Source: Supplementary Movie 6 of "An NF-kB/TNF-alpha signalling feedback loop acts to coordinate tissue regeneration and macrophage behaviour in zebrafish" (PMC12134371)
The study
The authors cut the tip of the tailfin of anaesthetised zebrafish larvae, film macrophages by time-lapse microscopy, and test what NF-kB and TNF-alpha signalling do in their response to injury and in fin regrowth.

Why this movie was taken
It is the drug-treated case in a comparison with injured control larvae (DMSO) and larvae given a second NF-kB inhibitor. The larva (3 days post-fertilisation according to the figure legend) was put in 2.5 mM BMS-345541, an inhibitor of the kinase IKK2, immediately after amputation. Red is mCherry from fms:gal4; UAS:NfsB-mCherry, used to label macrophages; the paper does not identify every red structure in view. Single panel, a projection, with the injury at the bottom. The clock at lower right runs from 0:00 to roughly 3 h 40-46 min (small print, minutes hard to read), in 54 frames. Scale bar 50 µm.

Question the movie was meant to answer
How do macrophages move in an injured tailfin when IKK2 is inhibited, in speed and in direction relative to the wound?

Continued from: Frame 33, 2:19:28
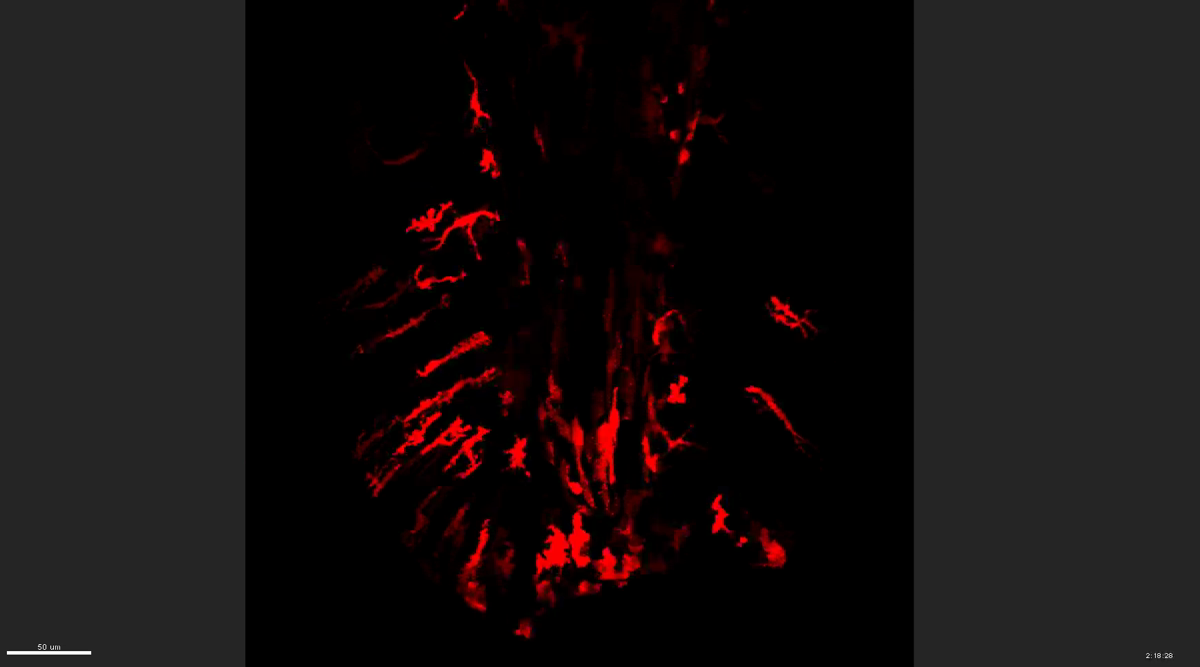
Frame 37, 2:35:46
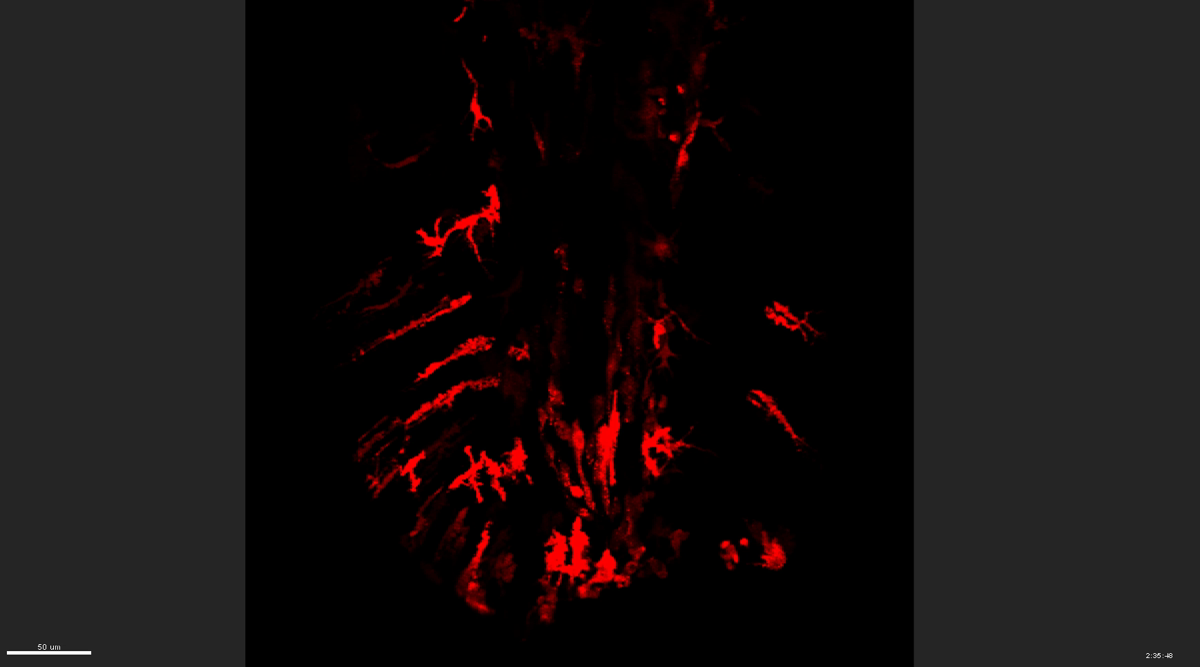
Macrophages still reach the cut, but more now gather at waypoints behind it, so under IKK2 inhibition contact and matrix may hold cells even while wound cues persist. In the sparser fin fold, one covers about 25 µm to the margin within 4 min, then rounds into compact lobes. Behind it, another swings outward before turning woundward at about 2 µm/min and settling onto the short branched process. Across the axis, a faint, perhaps deeper cell advances about 50 µm beside the axis, slowing from over 4 to 2 µm/min.

In the densely fanned fold, macrophages that had aligned with the processes reorient across them and touch a cell beside the axis, so matrix guidance is reversible. Another settles along a fanned process and becomes indistinguishable from it. Up the tail, two cells converge on the branched process from opposite ends.

The cell that had moved distally stretches back about 15 µm to the stump, arguing against shedding. The stump mass barely moves, consistent with retention there.

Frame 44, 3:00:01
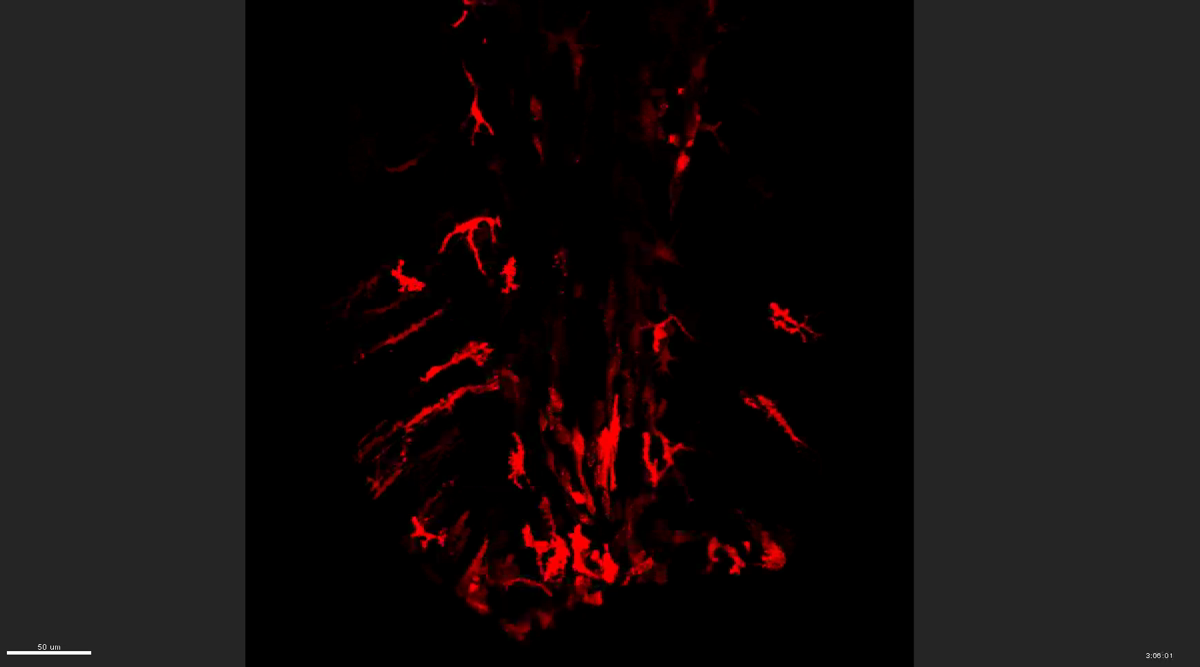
Macrophages held at waypoints now let go and move on, so three hours into IKK2 inhibition contact and matrix delay recruitment rather than end it. In the densely fanned fold, one from the reoriented cluster slips woundward at about 3 µm/min until it is no longer distinct. A second waits, then stretches and accelerates from 3 to 5 µm/min into the stump mass. The faint, perhaps deeper macrophage probably ends there too, after about 95 µm beside the axis at roughly 3 µm/min, though it overlaps their stationary neighbour on the way. That neighbour stays, so release is individual, probably through adhesion turnover.

Across the axis, arrival is not final: the lobed macrophage at the margin stretches and moves back about 20 µm within 9 min, then returns. The one on the short branched process extends a long arm and pulls free, probably covering 30–40 µm in one 4 min burst to meet it. The arch at the margin may therefore be two cells touching or one curved around debris.

Up the tail, the two macrophages leave their process at opposite ends, one following the axis woundward, the other entering the fin and stalling. The macrophage that had settled on a fanned process crosses to the next, leaving the first dimmer: it was resting, not merged. Dim bodies beyond the stump could be deeper cells or shed debris.

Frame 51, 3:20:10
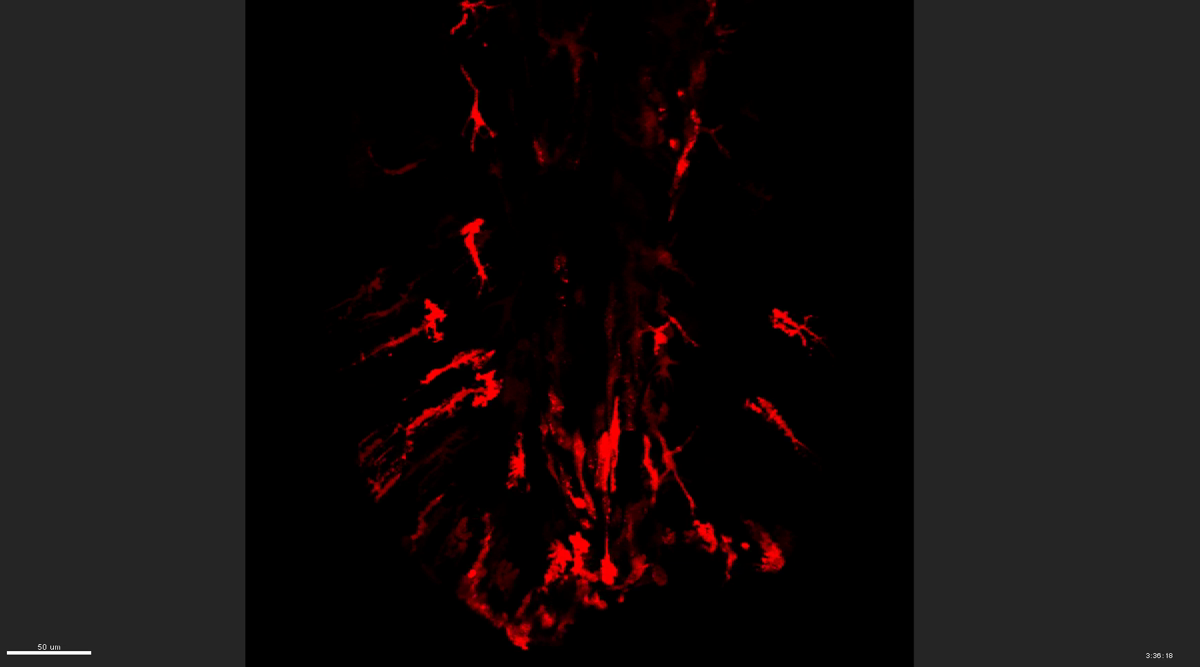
At 3:36, more than three and a half hours into IKK2 inhibition and about 30 min on, macrophages still move toward the wound, but most progress is now local, from one foothold to the next. The one following the axis covers about 65 µm, fastest early at roughly 4 µm/min, then slows to 1–2 µm/min as it crosses the bases of two fanned processes, probably gripping them. The cell stalled in the fin resumes at about 1 µm/min and branches onto another process.

The branched process they left now withdraws its outer arms, halving its span from about 33 to 16 µm in some 17 min. I treated it as fixed, but it may itself be a resting macrophage, so stillness alone does not identify mesenchyme.

At the cut, a macrophage stretches, reaches the margin at about 2 µm/min and blends in. The dim distal bodies brighten and join this rim, favouring cells over debris. Across the stump, a margin cell shifts some 15–20 µm back toward the axis within about 4 min, to the tip of a thin arm that a branched cell now extends, touches a dim body further in, then drifts back, so arrival does not end movement.

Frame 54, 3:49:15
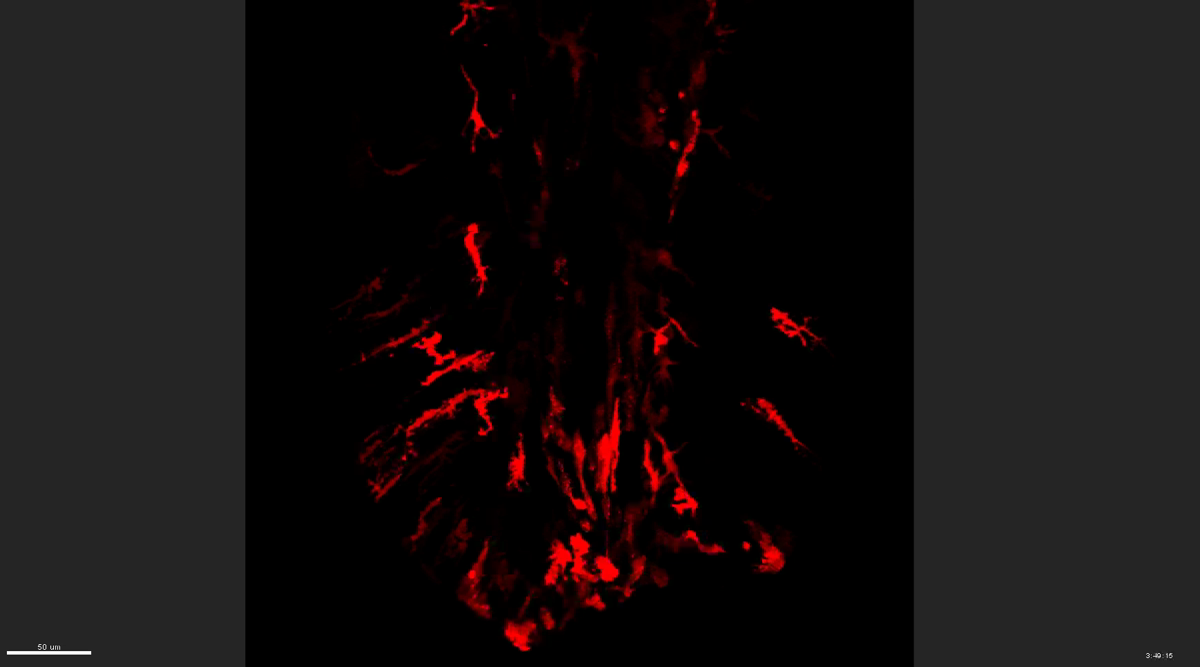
Macrophages again travel away from the cut, this time without returning before the movie ends, so at nearly four hours into IKK2 inhibition the margin does not hold every arrival. Beside the axis, one that had rounded at the margin stretches onto the branched cell's thin arm and moves back about 25 µm in 9 min (roughly 3 µm/min), ending compact over the arm. It may be climbing the arm or being drawn by its retraction; overlap hides which. A second follows inward by nearly 20 µm in the last 4 min. This could be weakening cues, local patrolling or early reverse migration.

In the densely fanned fold, one macrophage bridges woundward to the next process, mostly in the last 4 min, while another spreads at a process base and extends a woundward arm, so bias persists there. At the stump, one cell's long thread fades as its body rounds, suggesting rear retraction, and the clump on the distal rim stays compact and hardly grows.

Overall, IKK2 inhibition left macrophages motile and largely wound-directed; subtler changes in speed or direction need the controls.

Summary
After amputation, damaged tissue normally releases cues that draw macrophages through the fin fold, while IKK2 and NF-kB drive inflammatory gene expression. In this IKK2-inhibited larva, mCherry-positive cells were scattered at 0:00, with one bright mass at the stump. From the first 13 min, macrophages crawled woundward along the edges of the axis. They typically moved at 2–5 µm/min with bursts to about 7, so existing receptors and actin probably sufficed. A small nearby cell reached the cut edge by about 0:20, and the fastest, from the fin fold, by about 0:43. More arrived by 1:31 and clustered at 1:44, then spread along the cut by 2:01, often rounding and re-spreading. Between 2:18 and 3:06, cells paused at processes and beside other cells, then left individually. By the end (3:49), macrophages occupied much of the cut and tissue distal to the original stump, recruitment from behind had thinned, and two cells moved back from the margin. Many fanned processes stayed put and may be mesenchyme, but some sessile shapes proved to be macrophages.

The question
The movie answers partly. With IKK2 inhibited, macrophages remained motile and mostly moved woundward: sustained runs at 2–5 µm/min, peaks near 7 (0:13–0:35, 1:18–1:31), pauses near zero. These come from selected cells corrected for tail drift, not a population average. They are comparable with the mean of about 3 µm/min reported for peripheral macrophages in untreated cut fins (PMC6413720), though selected runs overstate a mean. Another NF-kB inhibitor left macrophage numbers at the wound unchanged while reducing tnfa-positive cells (PMC8032883), which fits recruitment that does not need the pathway. Direction is clearest from 0:00 to 0:52, and accumulation from 1:31 to 2:01. Exceptions are cells turning outward into the fin (1:31, 2:01) and margin cells moving back (2:36–2:44, about 3:20, 3:40–3:49). The movie cannot show whether speed or directionality differs from DMSO or the second inhibitor, nor that NF-kB was actually blocked. Overlapping cells and mixed labelling also limit tracking.

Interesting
Stop-and-go at footholds. Macrophages repeatedly paused on fin processes or beside other cells, then left singly (2:18–3:36). Matrix and contact may set recruitment pace as much as cues do. The pauses are clear; the cause is a guess. Label collagen and mesenchyme, track dwell times, and perturb integrins in drug and DMSO larvae.

Sessile cells that mobilise. The branched process up the tail held its position for three hours, then withdrew its arms (about 3:19–3:36), leaving a compact, elongated cell by the end. It may be a resident macrophage responding late. Moderately sure; overlap could mislead. Photoconvert it and co-label with mpeg1.

Exit from the margin and distal spread. One margin cell moved back about 20 µm and returned (2:36–2:53); later two moved inward and had not returned at the end (3:40–3:49), while others gathered distal to the original stump. This could mean patrolling or early reverse migration, with tissue extending beneath the distal cells. The whole tail slipped roughly 30 µm woundward, but both movements remain after allowing for it; their meaning is uncertain. Photoconvert wound macrophages, add a membrane marker to follow the tissue edge, film longer with controls, and include a TNF-alpha reporter.

